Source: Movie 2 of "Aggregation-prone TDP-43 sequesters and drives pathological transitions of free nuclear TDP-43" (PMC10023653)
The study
The authors used CRISPR/Cas9 to put fluorescent tags on the cell's own TDP-43, an RNA-binding protein linked to ALS and frontotemporal dementia, in human HEK293T cells. They study where it sits, how it assembles and how mobile it is under stress or alongside mutant TDP-43.

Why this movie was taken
It is a representative FRAP (fluorescence recovery after photobleaching) recording of live TARDBP-mAvicFP1 cells. The only signal is endogenous TDP-43-mAvicFP1, in a "fire" pseudocolour scale (brighter means more signal). Three panels, left to right: physiological puncta (no treatment), arsenite-induced puncta, and an arsenite-induced anisosome (oxidative stress, sodium arsenite, 50 µM in the paper). The paper defines puncta as small, homogeneous, rounded particles and anisosomes as spherical shells with a core void of TDP-43. The white circle marks the bleached region (about 2.5 µm; bleach about 3 s at full 488 nm laser power, after three baseline images). Each panel has its own clock, running from 0 to about 36-40 s. Confocal, 63x; scale bars 5 µm.

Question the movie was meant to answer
How does the TDP-43 signal in each type of assembly behave after bleaching, and does it differ between them?

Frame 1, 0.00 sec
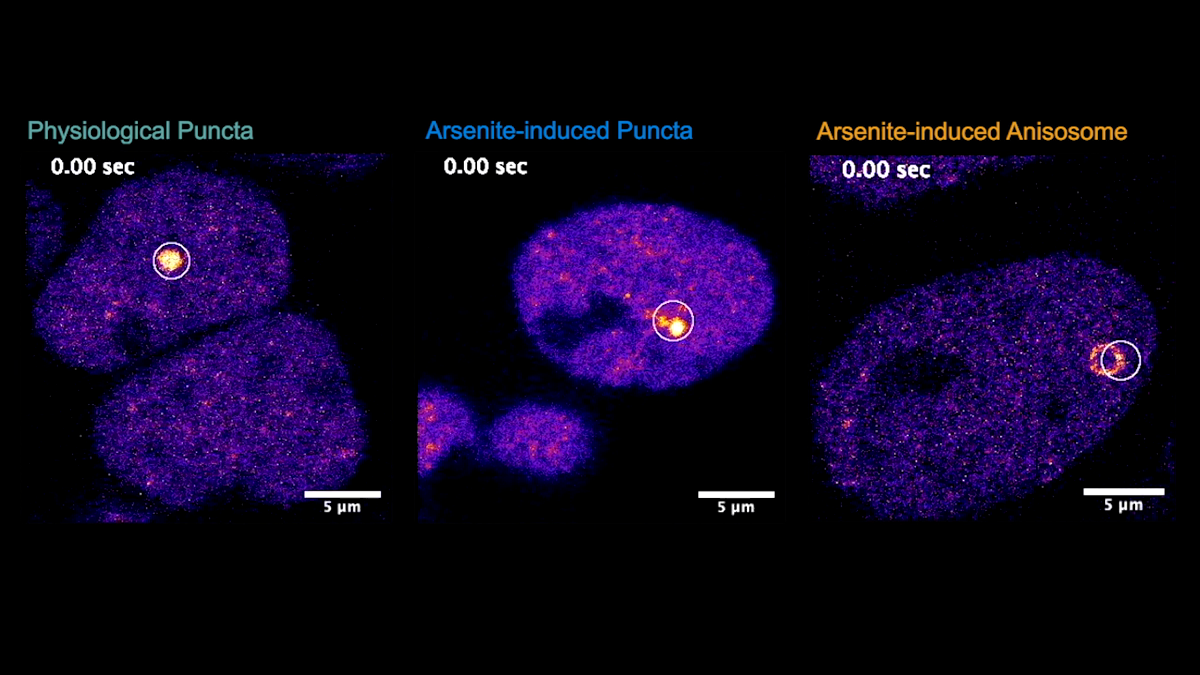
TDP-43 is a mainly nuclear RNA-binding protein that regulates splicing and RNA stability. From other work, its two RRMs grip UG-rich RNA, while its N-terminal domain and disordered C-terminal tail let it self-associate into condensates. Here, endogenous TDP-43-mAvicFP1 fills the nucleoplasm in a finely grained pattern and is nearly absent from the cytoplasm, so the arsenite-treated cells shown still hold their TDP-43 in the nucleus. The dark pockets within the nuclei are probably nucleoli, which TDP-43 largely avoids.

All three assemblies are at baseline, before bleaching. The untreated nucleus concentrates TDP-43 in one compact punctum, although its neighbour has no comparable one. The arsenite punctum is a dense focus with a dimmer extension pointing toward the presumed nucleolus, among many smaller foci. The anisosome holds TDP-43 in a shell around a dimmer core, near the nuclear edge; in other studies such cores contain HSP70 family chaperones.

Bleaching will irreversibly silence the tagged molecules inside each circle, so any returning signal must come from unbleached TDP-43 moving in. Fast return would mean loosely held, exchanging molecules; little return would mean stable binding or a more solid state. The circle encloses the physiological punctum but only part of the anisosome, whose recovery could therefore also come from movement along its own shell.

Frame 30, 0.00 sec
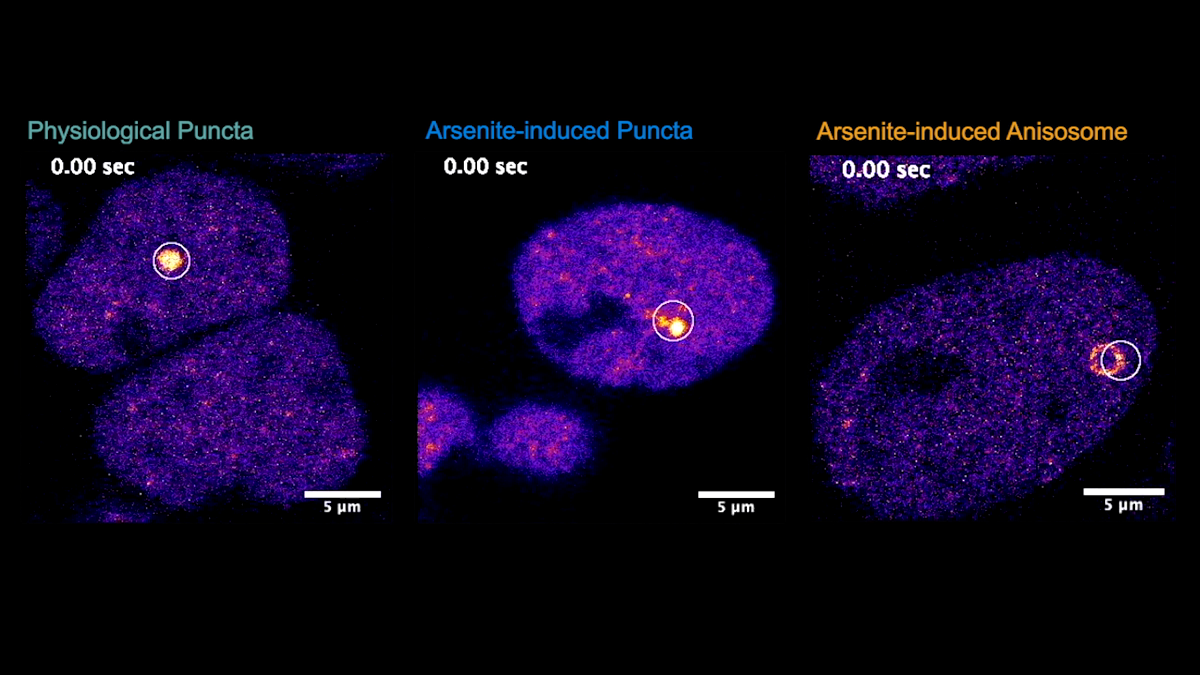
None of the three TDP-43 assemblies changes here. All three clocks still read 0.00 sec and even the fine nucleoplasmic grain repeats, so this is a held baseline image with no biological time passing. It therefore says nothing about whether the assemblies are stable.

Even in a truly running baseline, a constant punctum or shell would not mean its TDP-43 is immobile. If molecules leave for the nucleoplasm as fast as others bind, brightness and shape stay the same while the contents turn over. Bleaching is needed to reveal that hidden exchange, because it makes the resident molecules distinguishable from newcomers. The dilute nucleoplasmic TDP-43 around each assembly is the probable reservoir for any replacement.

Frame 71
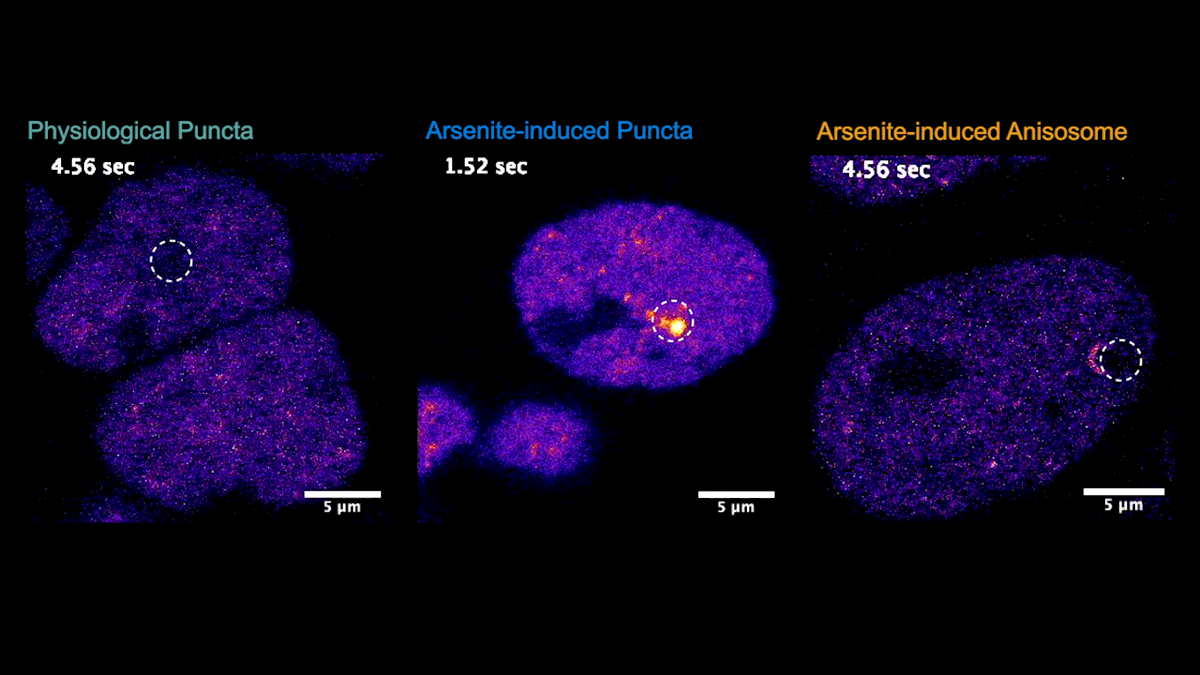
The bleach has silenced the tagged TDP-43 in two assemblies without necessarily removing the protein. At 4.56 sec the physiological punctum has vanished into a patch about half as bright as the surrounding nucleoplasm, but its unfluorescent molecules are probably still assembled there. The anisosome loses the part of its shell inside the circle, while a crescent outside survives, about a third dimmer than before. That dimming could come from stray bleaching light, or from shell molecules swapping with bleached ones during the roughly 3-second pulse.

The nucleoplasm within a few micrometres of each circle also loses roughly a fifth to a quarter of its signal, while the far side of each nucleus loses under a tenth and the untreated neighbour does not change. This fits mobile TDP-43 wandering through the beam and carrying bleached molecules a short way outward, or stray light around the circle; either would dim the local pool that must resupply the assemblies and limit the maximum recovery.

The arsenite punctum is still at baseline: at 1.52 sec its dense focus and extension remain bright, so it was stable over that short interval. Its clock lags, so the three cannot yet be compared.

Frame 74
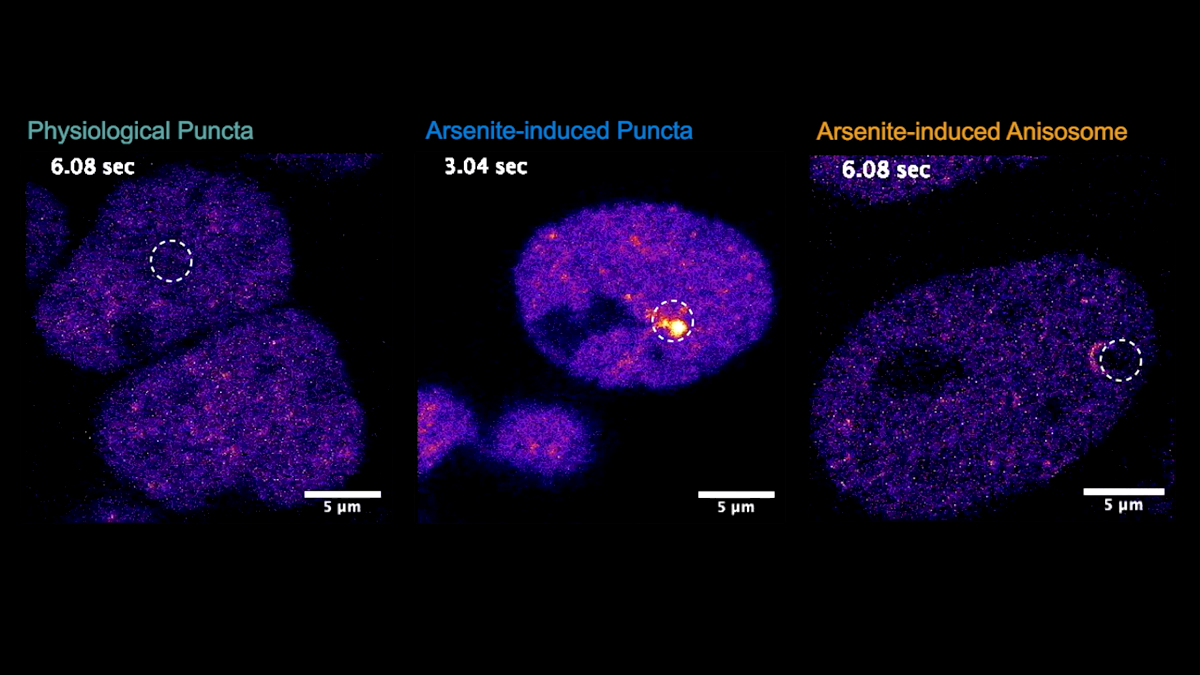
Recovery has barely begun 1.52 s after the first post-bleach image. The patch where the physiological punctum sat looks slightly less dark, hinting that unbleached TDP-43 is drifting in from the nucleoplasm, but no focus has reformed, so refilling of the dilute phase may precede visible rebinding in the punctum. A freely diffusing protein of this size would cross a 2.5 µm circle in well under a second. The lingering deficit therefore suggests that much TDP-43 is slowed, probably by repeated binding to RNA and to the punctum itself.

The anisosome's bleached side stays dark while the crescent outside persists at unchanged brightness. Shell molecules have thus not visibly spread along the shell to fill the gap, though this is too early to call the shell immobile.

The arsenite punctum, at 3.04 sec, is still unbleached. It keeps its dense focus and extension across its baseline, so any coming loss can be attributed to the laser.

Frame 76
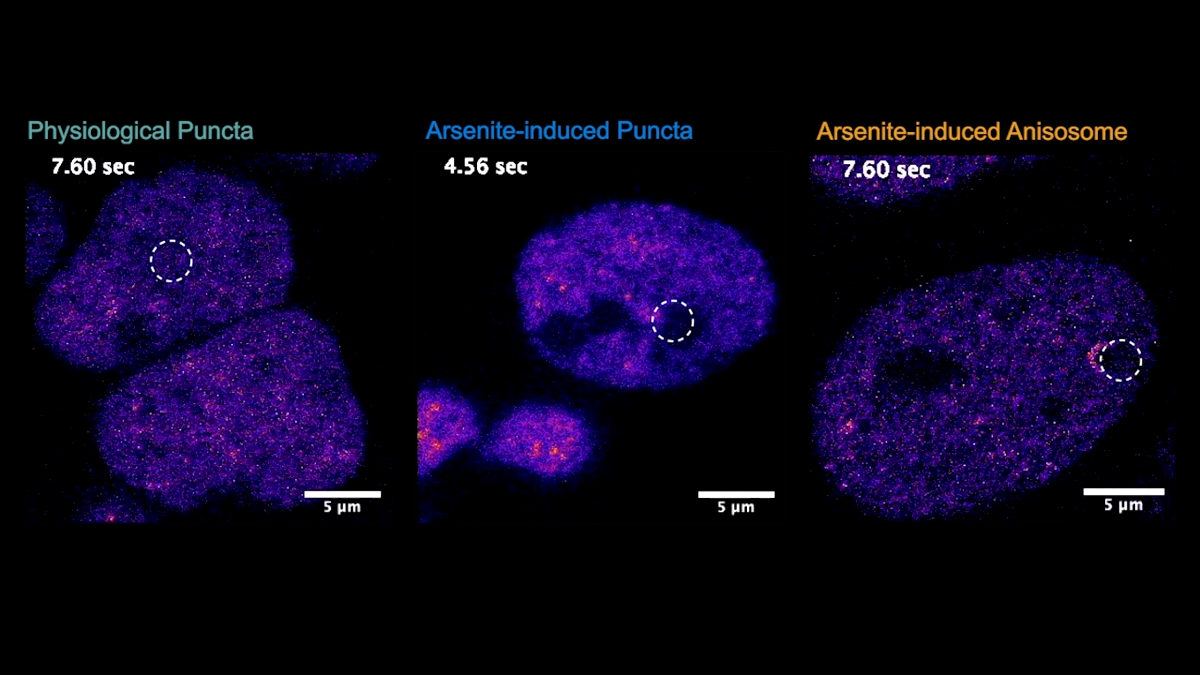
Bleaching has now silenced TDP-43 in the arsenite punctum: at 4.56 sec its dense focus is gone, and only a weak trace of the extension remains at the circle's nucleolar edge. The dark zone spills beyond the circle, and the nucleus as a whole dims by about a third while the neighbouring cells do not. Bleached, mobile TDP-43 probably dispersed through the nucleoplasm during the pulse, as unbleached molecules wandered into the beam. Stray laser light could also widen the zone, and the neighbours' slight brightening suggests that a small focus shift contributes.

The physiological site, 3.04 s after its first post-bleach image, now has grain close to that of the surrounding nucleoplasm but still no focus. The dilute TDP-43 is thus refilling before any visible reconcentration in the punctum.

The anisosome's bleached side remains dark and its surviving crescent is unchanged; shell molecules still show no visible spread into the gap.

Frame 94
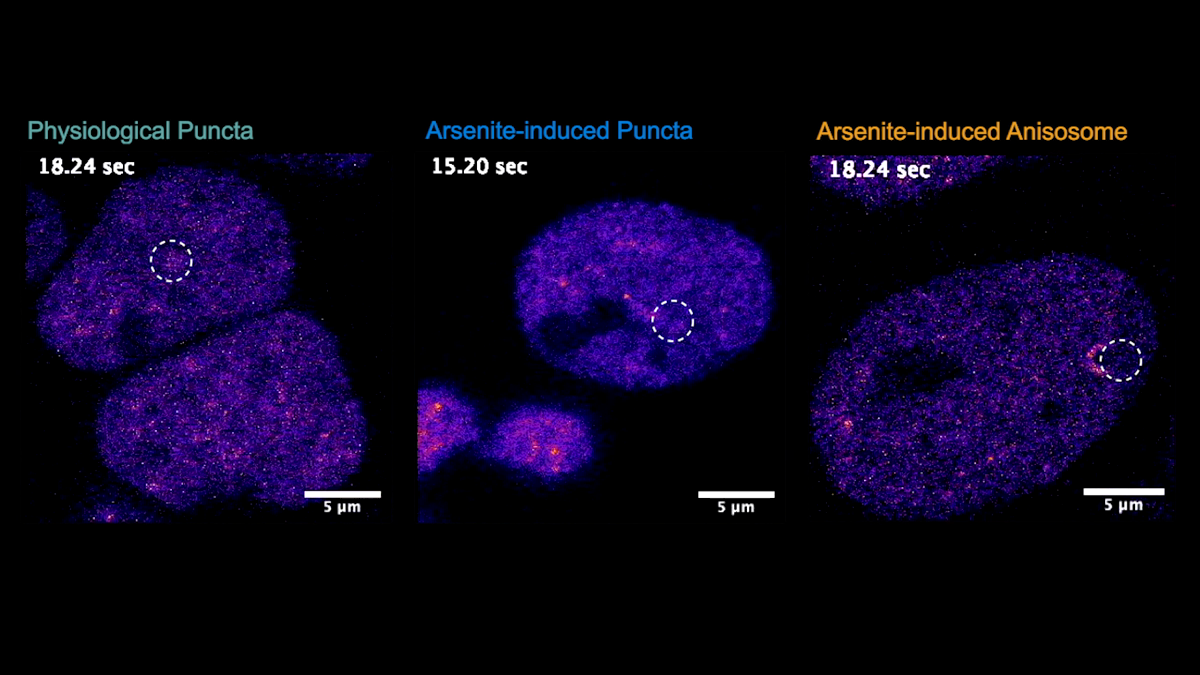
TDP-43 is now returning to both bleached puncta and, very faintly, to the anisosome's shell. At the physiological site, 13.68 s after its first post-bleach image, a small cluster has re-emerged at nearly one and a half times the nucleoplasmic level around it. This suggests that the scaffold survived bleaching and that unbleached TDP-43 is exchanging into it, although the grain makes the cluster tentative in any single image.

In the arsenite punctum's nucleus, the dark zone partly fills over 10.64 s while the brighter far side fades and the nuclear total stays nearly constant, so mobile TDP-43 is probably redistributing across the nucleus. The bleached site reaches nucleoplasmic brightness, with only a hint of extra signal and no dense focus. Much of this is therefore dilute-phase refilling, and part of the punctum may be slower to exchange.

The anisosome's gap still looks dark beside a persistent crescent, but over several images the missing arc has become brighter than both the core and the nucleoplasm inside the circle, regaining roughly a tenth of what it lost. TDP-43 is therefore binding back at the shell itself. The crescent has not dimmed, so the newcomers probably come at least partly from the nucleoplasm.

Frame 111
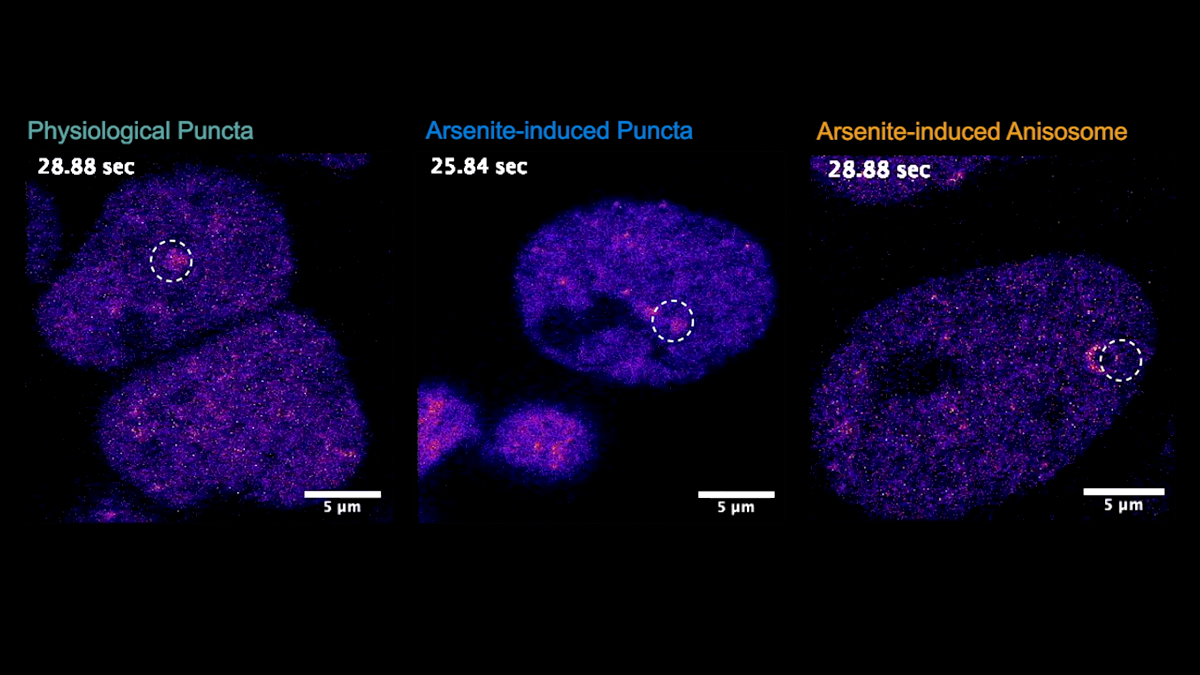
Unbleached TDP-43 is now reconcentrating in all three assemblies, not just refilling the nucleoplasm around them. The physiological cluster strengthens into a compact focus, about twice the surrounding level, by 24.32 s after its first post-bleach image. The arsenite focus is equally clear 21.28 s after its own; at matched times after bleaching it does not lag. The bleached part of its extension regains a little signal, while the trace at the circle's edge was never lost.

Both foci reform where they were, which supports a surviving scaffold that keeps recruiting TDP-43. Because the surrounding dilute phase filled first, binding turnover probably limits this later step: bleached molecules must let go as bright ones bind. Both remain far dimmer than at baseline, through unfinished exchange, an immobile fraction or a depleted bright pool.

The anisosome's missing arc also returns, faintly enough to pass for noise in one image but consistently at the shell's position across several, with the core still dark. It has regained about a fifth of its lost signal. The arc brightens along its whole length rather than advancing from the crescent's ends, and the crescent does not fade, which favours entry from the nucleoplasm over flow along the shell.

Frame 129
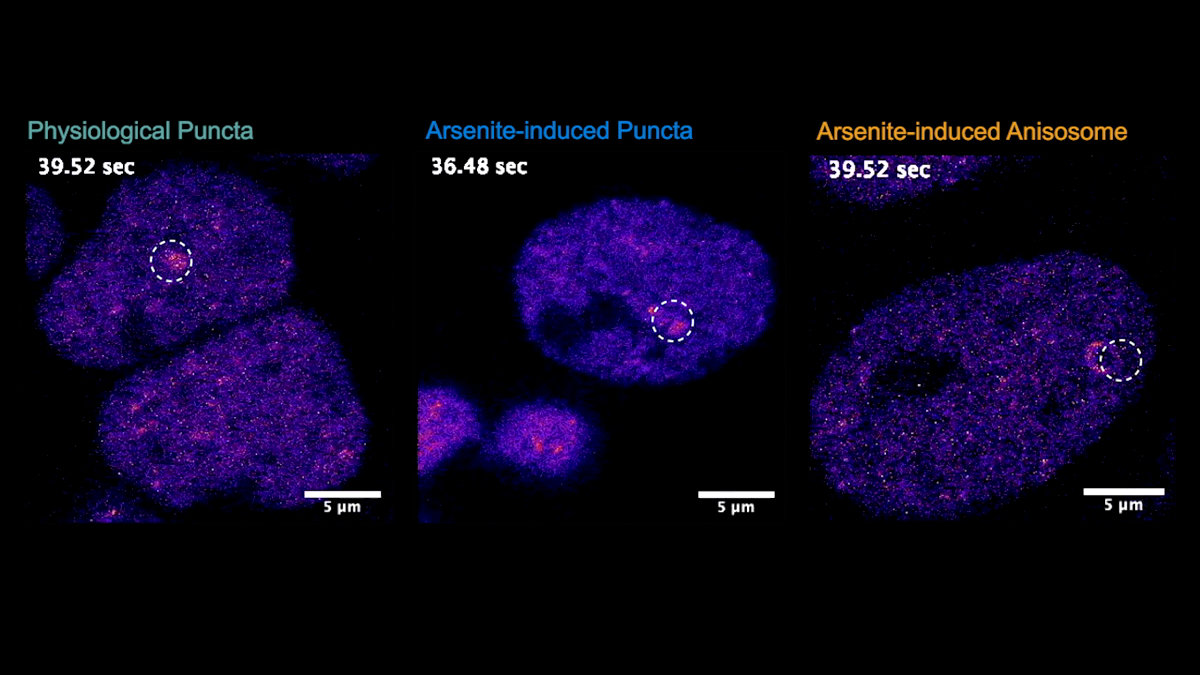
Both puncta keep exchanging TDP-43 with the nucleoplasm, and the anisosome holds the faint arc it has regained. The arsenite focus is still brightening 32 s after its first post-bleach image, so late-arriving unbleached molecules are still replacing bleached ones. The physiological focus gains by a similar amount, though its flicker is larger, and shows no clear plateau. Each has regained at most about a quarter of its lost signal. That is an upper estimate, because their baseline foci were saturated; the depleted nuclear pool could explain part of the shortfall.

The anisosome's once-missing rim, 35 s after its first post-bleach image, remains dim beside the crescent yet stands at about twice the level of the nucleoplasm inside the circle. It too has regained about a fifth of its loss, and has not clearly risen over the last 10 s. The crescent looks fainter only in the last image, too briefly to count as loss. The shell is thus neither sealed nor wholly immobile: part of its TDP-43 exchanges, while the rest is held longer or awaits bright partners. Laser damage to part of the shell remains possible. In these examples, arsenite does not immobilise TDP-43 in either type of assembly.

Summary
TDP-43 in these living cells is mainly nuclear, spread through the nucleoplasm and concentrated in puncta or an anisosome shell. Both arsenite-treated nuclei shown keep their TDP-43. Bleaching silenced the tagged molecules, so returning signal tracks unbleached TDP-43 moving in.

By 4.56 s on each panel's clock, both puncta had vanished and the anisosome had lost the part of its rim inside the circle. Dilute TDP-43 returned first: the physiological site matched its surroundings within about 3 s, while the arsenite punctum's nucleus partly evened out over roughly 10 s. Foci then re-emerged where they had been: the physiological one tentatively at 18.24 s and clearly by 28.88 s, the arsenite-induced one clearly by 25.84 s on its own clock, with no lag at matched times after bleaching. Both were still dimmer than at baseline at the end. Probably a surviving scaffold releases bleached molecules and binds bright ones. The anisosome's missing rim also came back as a faint arc, detectable over several images by about 18 s and at about a fifth of its lost signal from about 28 s.

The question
All three assemblies recover partially over about 32-35 s. Estimated from the display brightness, each regains about a fifth to a quarter of the signal lost from the assembly itself; for the puncta this is an upper estimate, because their baseline was saturated. The baseline and first post-bleach images (4.56 s on each clock) show the loss; the last frames show the return.

By eye the puncta seem to recover and the anisosome does not, but its thin, dim rim beside a bright crescent hides a real return. The visible difference is in form more than in recovered fraction: the puncta, the arsenite one most clearly, still rise at the end, while the arc has not clearly risen over the last 10 s. The movie answers the question partly. There is one example of each, the recording is noisy and short, the anisosome was only partly bleached, and each panel may be scaled differently, so it cannot rank the assemblies or give half-times. It does argue against a fully solid shell. Elsewhere, shells of RNA-binding-deficient TDP-43 in yeast recover rapidly after bleaching (PMC12688062).

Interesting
1. The arsenite punctum's nucleus keeps a wide dark zone that only partly evens out over about 10 s, while the nuclear total stays nearly constant. Dilute TDP-43 may be slowed by repeated RNA binding; stress lowers nuclear TDP-43 mobility in other work (PMC9485239). The gradient is clear, the cause a guess; stray bleaching or focus shift may contribute. Bleaching nucleoplasm away from puncta, in wild-type and RNA-binding-deficient TDP-43, with and without arsenite, would test it.

2. The anisosome's bleached arc brightens along its whole length and the unbleached crescent does not fade, so TDP-43 probably enters the shell from the nucleoplasm more than it flows along it. I am moderately confident, given the noise. Comparing half-shell with whole-shell bleaching over minutes would separate the two routes.

3. The physiological punctum reforms in place, and its neighbour has no comparable one in this plane. It could be built on an existing nuclear body, such as a paraspeckle or Cajal body, where TDP-43 is found in other work (PMC12930980). This is speculative; NEAT1 RNA FISH, coilin staining and z-stacks with a cell-cycle marker would test it.

